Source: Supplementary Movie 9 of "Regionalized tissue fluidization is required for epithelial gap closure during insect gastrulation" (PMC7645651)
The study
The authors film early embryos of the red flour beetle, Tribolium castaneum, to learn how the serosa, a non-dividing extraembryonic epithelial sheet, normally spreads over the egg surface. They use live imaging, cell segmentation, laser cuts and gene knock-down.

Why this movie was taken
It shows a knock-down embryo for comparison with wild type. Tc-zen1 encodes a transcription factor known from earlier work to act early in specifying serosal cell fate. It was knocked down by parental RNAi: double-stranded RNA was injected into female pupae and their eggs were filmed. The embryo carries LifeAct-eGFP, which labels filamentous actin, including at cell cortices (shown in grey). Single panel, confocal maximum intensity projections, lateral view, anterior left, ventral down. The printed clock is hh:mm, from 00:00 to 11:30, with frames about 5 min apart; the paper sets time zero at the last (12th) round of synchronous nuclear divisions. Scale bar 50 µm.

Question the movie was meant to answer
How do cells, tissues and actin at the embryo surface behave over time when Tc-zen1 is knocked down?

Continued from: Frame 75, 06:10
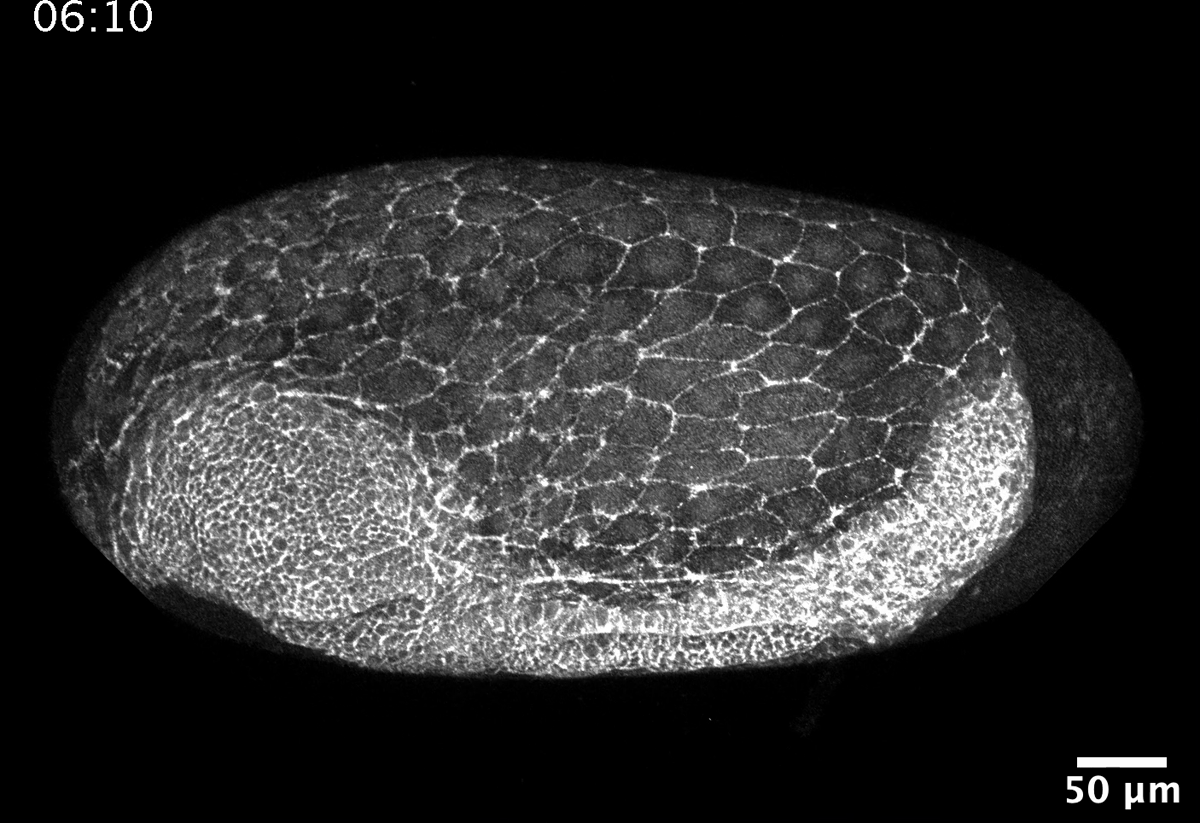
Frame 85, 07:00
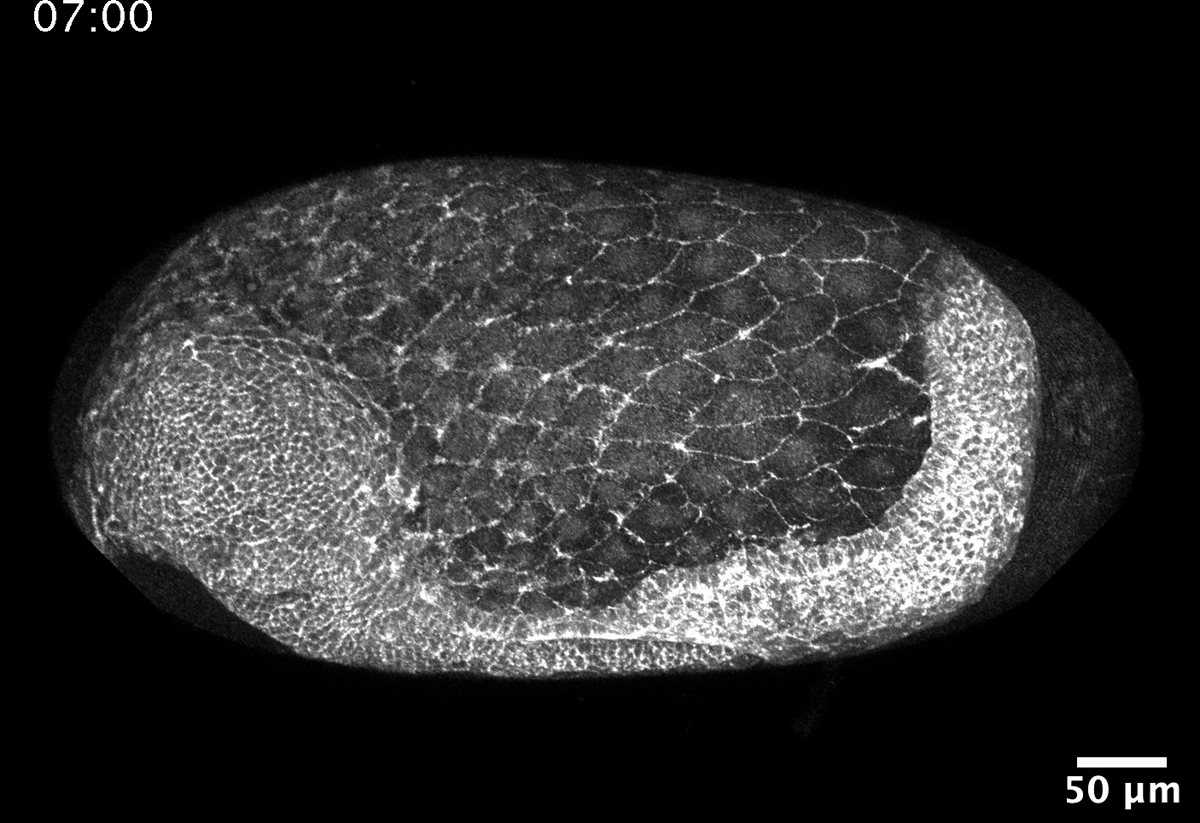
The germband keeps extending, and its posterior now wraps around the egg end onto the dorsal side. The dense posterior tissue climbs steadily by about 70 µm, more than in the last interval, while the head lobe shifts another 20 µm anteriorly and about 30 µm dorsally. Convergent extension still explains this best, with growth by division possibly adding to it.

The amniotic fold keeps closing over the ventral side from behind. Its rim advances another 50 µm or so anteriorly, about 1 µm per minute, shortening the strip of exposed small cells. From about 06:40 a nearly continuous actin-rich line, over 100 µm long, runs along the rim on the ventral flank. It may be a partial supracellular cable, or simply the fold's crease seen edge-on; it does not encircle the head.

The posterior band's inner border turns from oblique to nearly dorsoventral, and its edge cells appear as narrow profiles at right angles to it, probably a tall epithelium seen side-on. After about 06:45, LifeAct thickens at a few broad-cell junctions touching this edge, and nearby cells taper toward them, suggesting local tension.

The crease behind the head smooths out, so that bending was transient. The head remains uncovered, consistent with missing serosal spreading.

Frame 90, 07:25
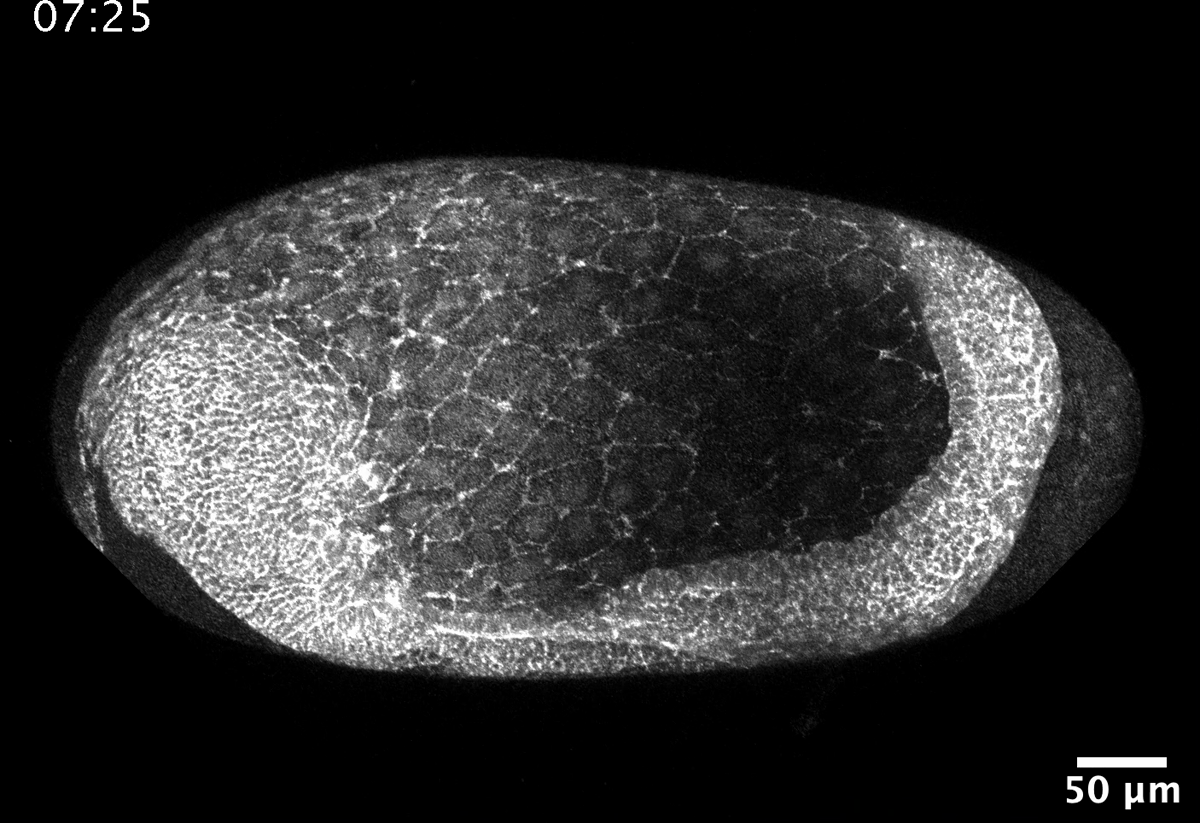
The germband keeps extending from both ends. The dorsal tip of its posterior moves another 30 µm or so anteriorly along the dorsal side, while the bend around the egg end moves about 10–15 µm toward the posterior pole. The head's rear edge advances about 20 µm anteriorly, with little movement at its front, so the head lobe compacts or rotates rather than simply translating.

Ventrally, the amniotic fold's rim advances a further 25–30 µm anteriorly at an undiminished pace, still well short of the head.

Beside the posterior band, the thick actin junctions shrink and one bright focus ends up well clear of the border, exposing more broad-cell surface. This tension site was therefore transient, not a growing cable. LifeAct also collects at the head's rear edge, perhaps a new tension point.

At 07:25 a smooth, round patch about 170 µm wide dims over the posterior flank. It cuts across both the broad cells and the ventral germband beside them, and faint outlines persist within it. A patch that ignores tissue boundaries is probably an optical loss, not collapse, rupture or actin disassembly; the brighter head in the same frame probably reflects display rescaling. The head is still uncovered.

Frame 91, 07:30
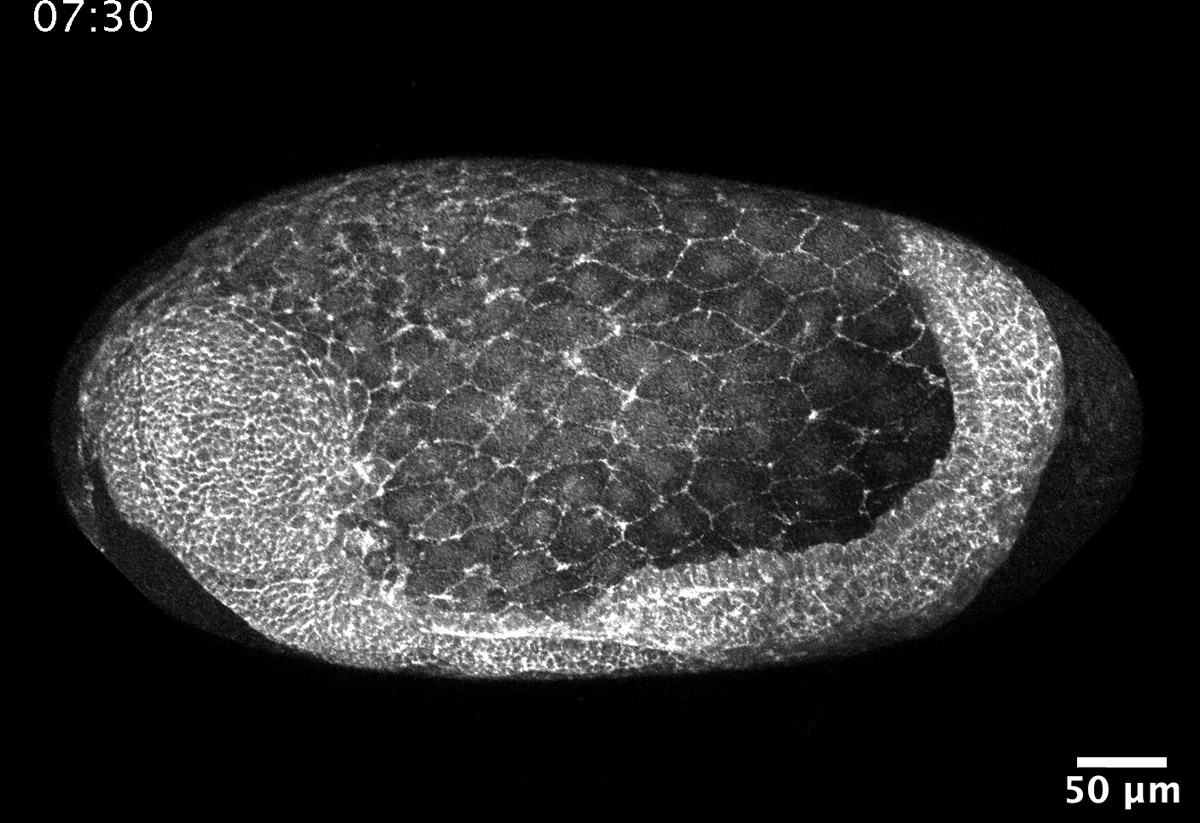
The broad-celled flank sheet is intact, and its dimming at 07:25 was a passing optical loss. Within one frame, a continuous mosaic of large polygons, many about 40–50 µm across, is visible again up to the edge of the germband, with junctions matching the faint remnants seen before. Only the part nearest the posterior band is still dim. A torn or collapsed sheet would be unlikely to rebuild this network in five minutes.

Most of these cells have thin junctions and a diffuse central glow, probably thicker cytoplasm around the nucleus in a flattened cell. LifeAct concentrates at scattered vertices where junctions converge, perhaps local tension points, but no cable joins them. They still fit presumptive amnion, although shape alone cannot prove it.

The germband barely moves, as expected over so short an interval, and the head remains uncovered.

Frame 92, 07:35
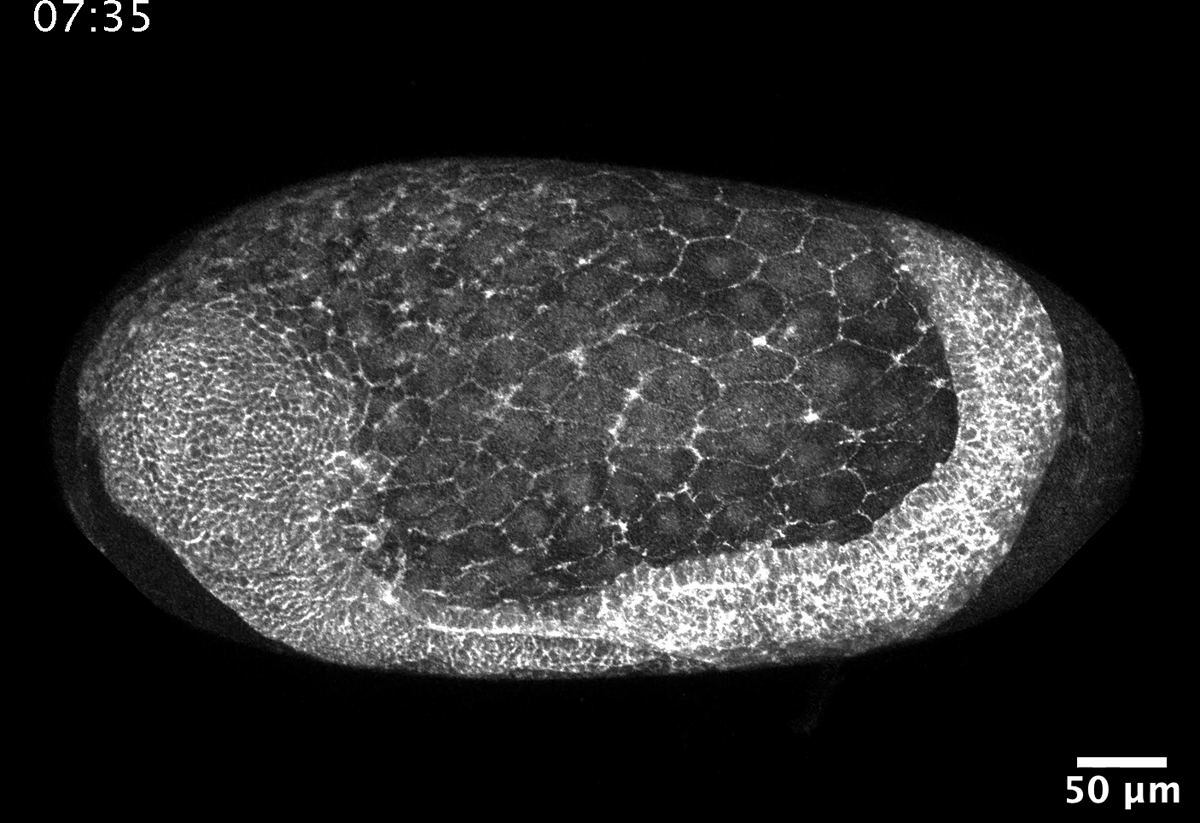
The flank sheet remains continuous, and the germband holds its position while continuing to surround it. The germband's inner border shifts by only a few micrometres, and the same large polygons can be matched across the five minutes.

Within this stable network, cortical actin redistributes locally. An ordinary vertex among the mid-posterior broad cells becomes a strong LifeAct focus, while a neighbouring focus nearer the germband persists. Short junctions near mid-flank also brighten. Actomyosin is probably concentrating where several stretched cells meet, perhaps reinforcing these points under load, but one frame cannot show whether this lasts. The foci remain isolated, with no cable between them.

The ventral germband and posterior flank regain the signal they had before the dimming at 07:25, and the head returns to its earlier level. This completes an optical recovery and reports no new actin assembly. The head remains uncovered.

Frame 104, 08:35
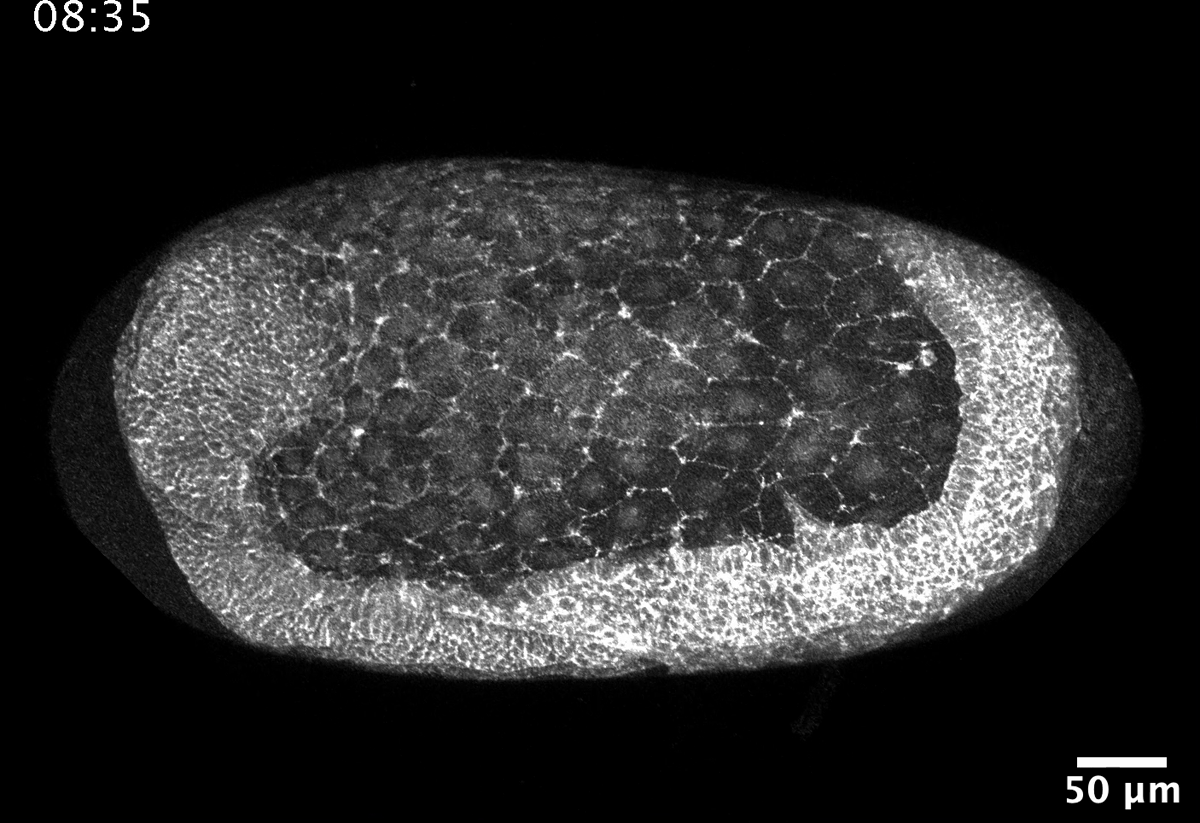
The germband now bends up around the anterior end, and most of the deformation is at the head. The head lobe's dorsal limit rises about 40 µm. The ventral part of its rear edge retreats more than 50 µm anteriorly, fastest after about 08:00, while the dorsal part hardly moves. The lobe therefore probably rotates dorsally rather than simply sliding forward. The head also rises dorsally in the study's wild-type embryo (Supplementary Movie 1), so this movement does not depend on the missing serosa. It flattens at the front and pulls away from the eggshell by roughly 20 µm. Contraction or bending of the germband may drive this, but a change in yolk shape could contribute.

Broad cells occupy the freed notch. Small, actin-rich cells at the head's rear edge open into larger polygons and the LifeAct clusters between them disperse, so that tension point was transient.

Ventrally, the amniotic fold's rim advances about 30 µm more but slows markedly. Posteriorly, the dorsal advance has nearly stalled. The germband's ventral border grows ragged, and a pointed spur appears by 08:35, perhaps edge tissue tugged by an adjoining junction. The head remains uncovered, without an encircling cable.

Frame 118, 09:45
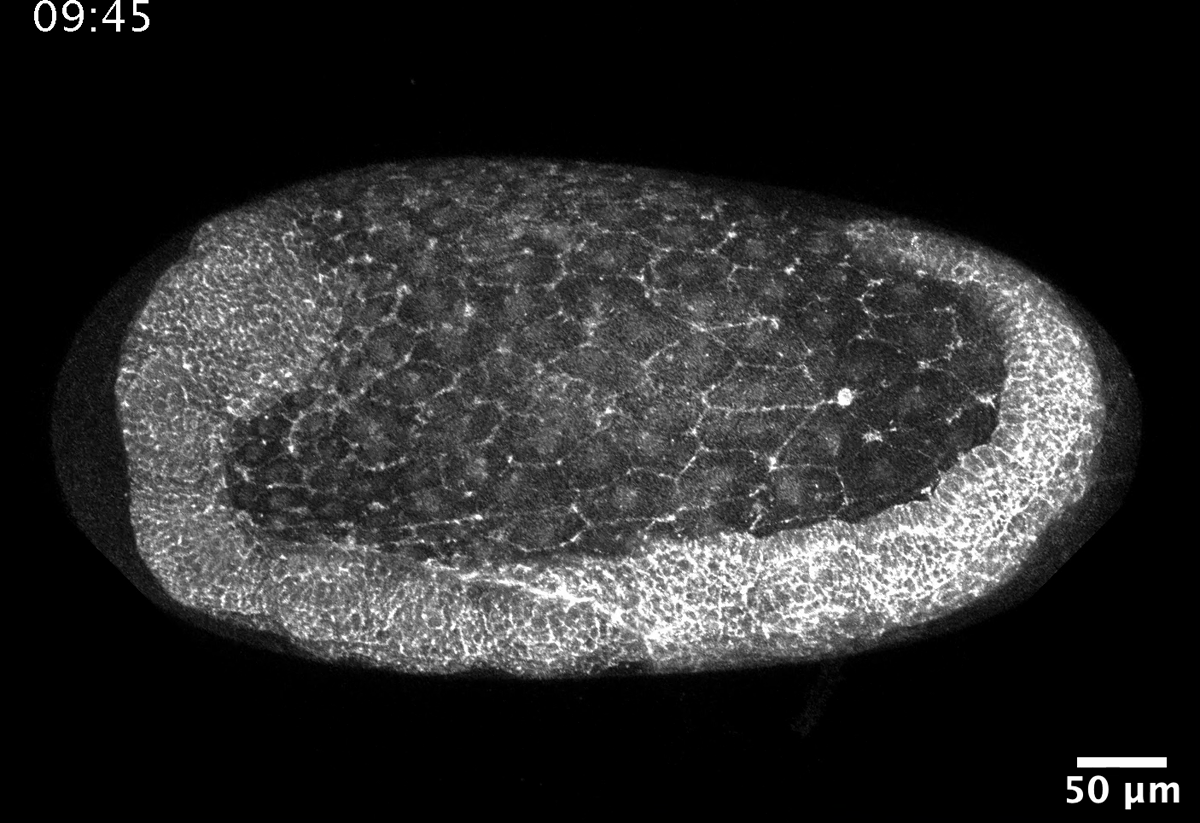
The germband keeps lengthening around the posterior end while its posterior part narrows. Its inner border moves back toward the pole by about 25–30 µm and its outer bend by about 10–15 µm, while the dorsal tip becomes slimmer and reaches roughly 20 µm farther anteriorly, so extension had slowed but not stopped. Convergent extension fits best, though tissue rolling out of view would also narrow the band.

The amniotic fold, in contrast, has stalled. Its rim gains only about 5 µm in these 70 minutes and rests near the middle of the egg. Its flank part turns oblique as the germband's dorsal border rises. The posterior half is covered ventrally, and everything in front of the rim stays exposed.

The broad cells fill the space gained, and some mid-posterior ones stretch along the anterior-posterior axis. The edge spur thins and is absorbed by about 09:35, suggesting that a local attachment or pull relaxed. A rounded, LifeAct-rich body near the border seems to move some 45 µm away, mostly after 09:20 and past junctions that hold still. It may be an extruded cell or fragment; so at least part of the actin here was not junctional. Anteriorly, the notch behind the head advances slightly.

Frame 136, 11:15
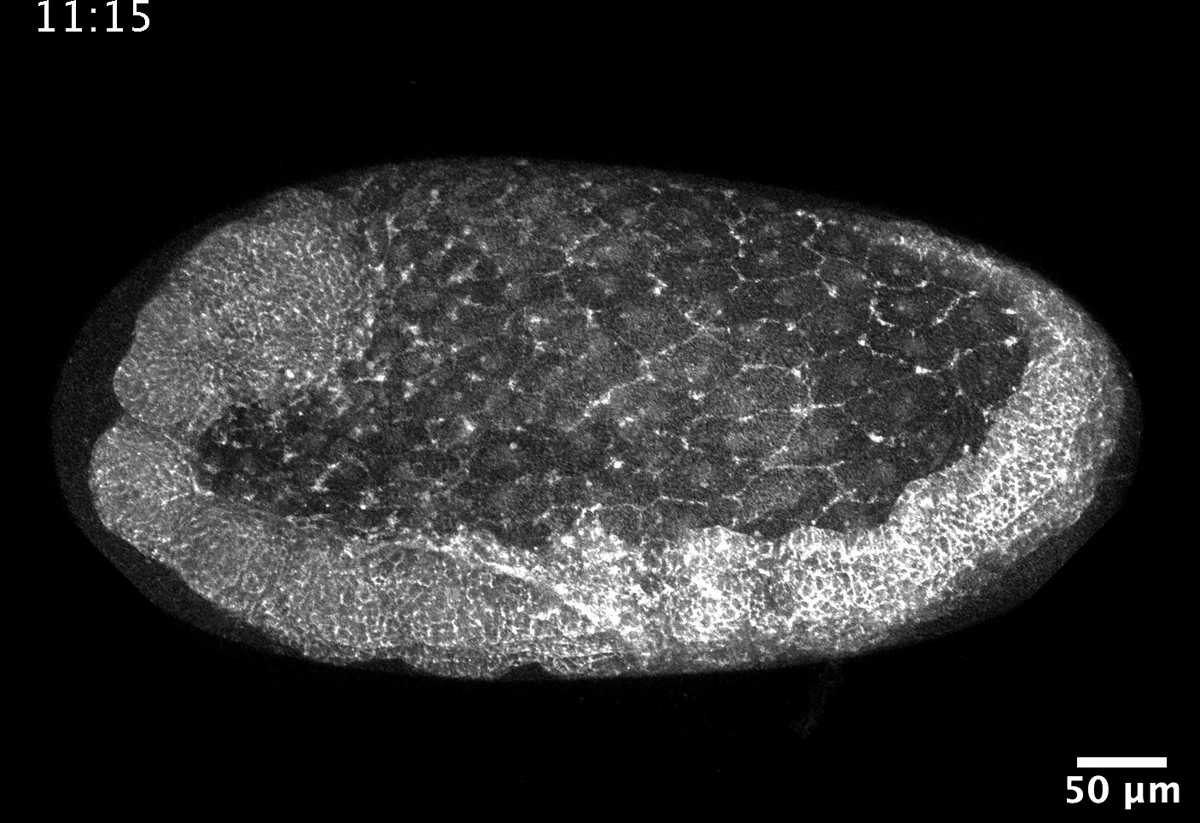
The germband now folds sharply at its anterior end, dividing the dorsal head lobe from the tissue ventral to it. A shallow indentation at the anterior margin deepens into a cleft by about 10:30, and the ventral lobe pushes roughly 25 µm anteriorly while the head rounds up, its rear edge creeping about 10–15 µm posteriorly. This probably reflects buckling as an elongating germband bends around the yolk, though local constriction could also shape the cleft. By 10:45 shallow indentations about 75 µm apart also mark the ventral outline, so the cleft may instead be the foremost of a series of segmental furrows. The notch behind it advances and narrows, crowding its once-larger presumptive amnion cells into small profiles, probably by compression.

Posteriorly, the inner border yields another 10–15 µm toward the pole and the dorsal tip fades and thins, perhaps rolling out of view. The germband's ventral-flank border becomes scalloped; early segmental bulges or uneven amniotic pull could explain this.

The rounded LifeAct-rich body is no longer distinct by 10:00, while nearby junctional foci persist, supporting a non-junctional origin. The amniotic fold's rim holds near mid-egg. The flank sheet stays continuous, the head uncovered and no encircling cable appears.

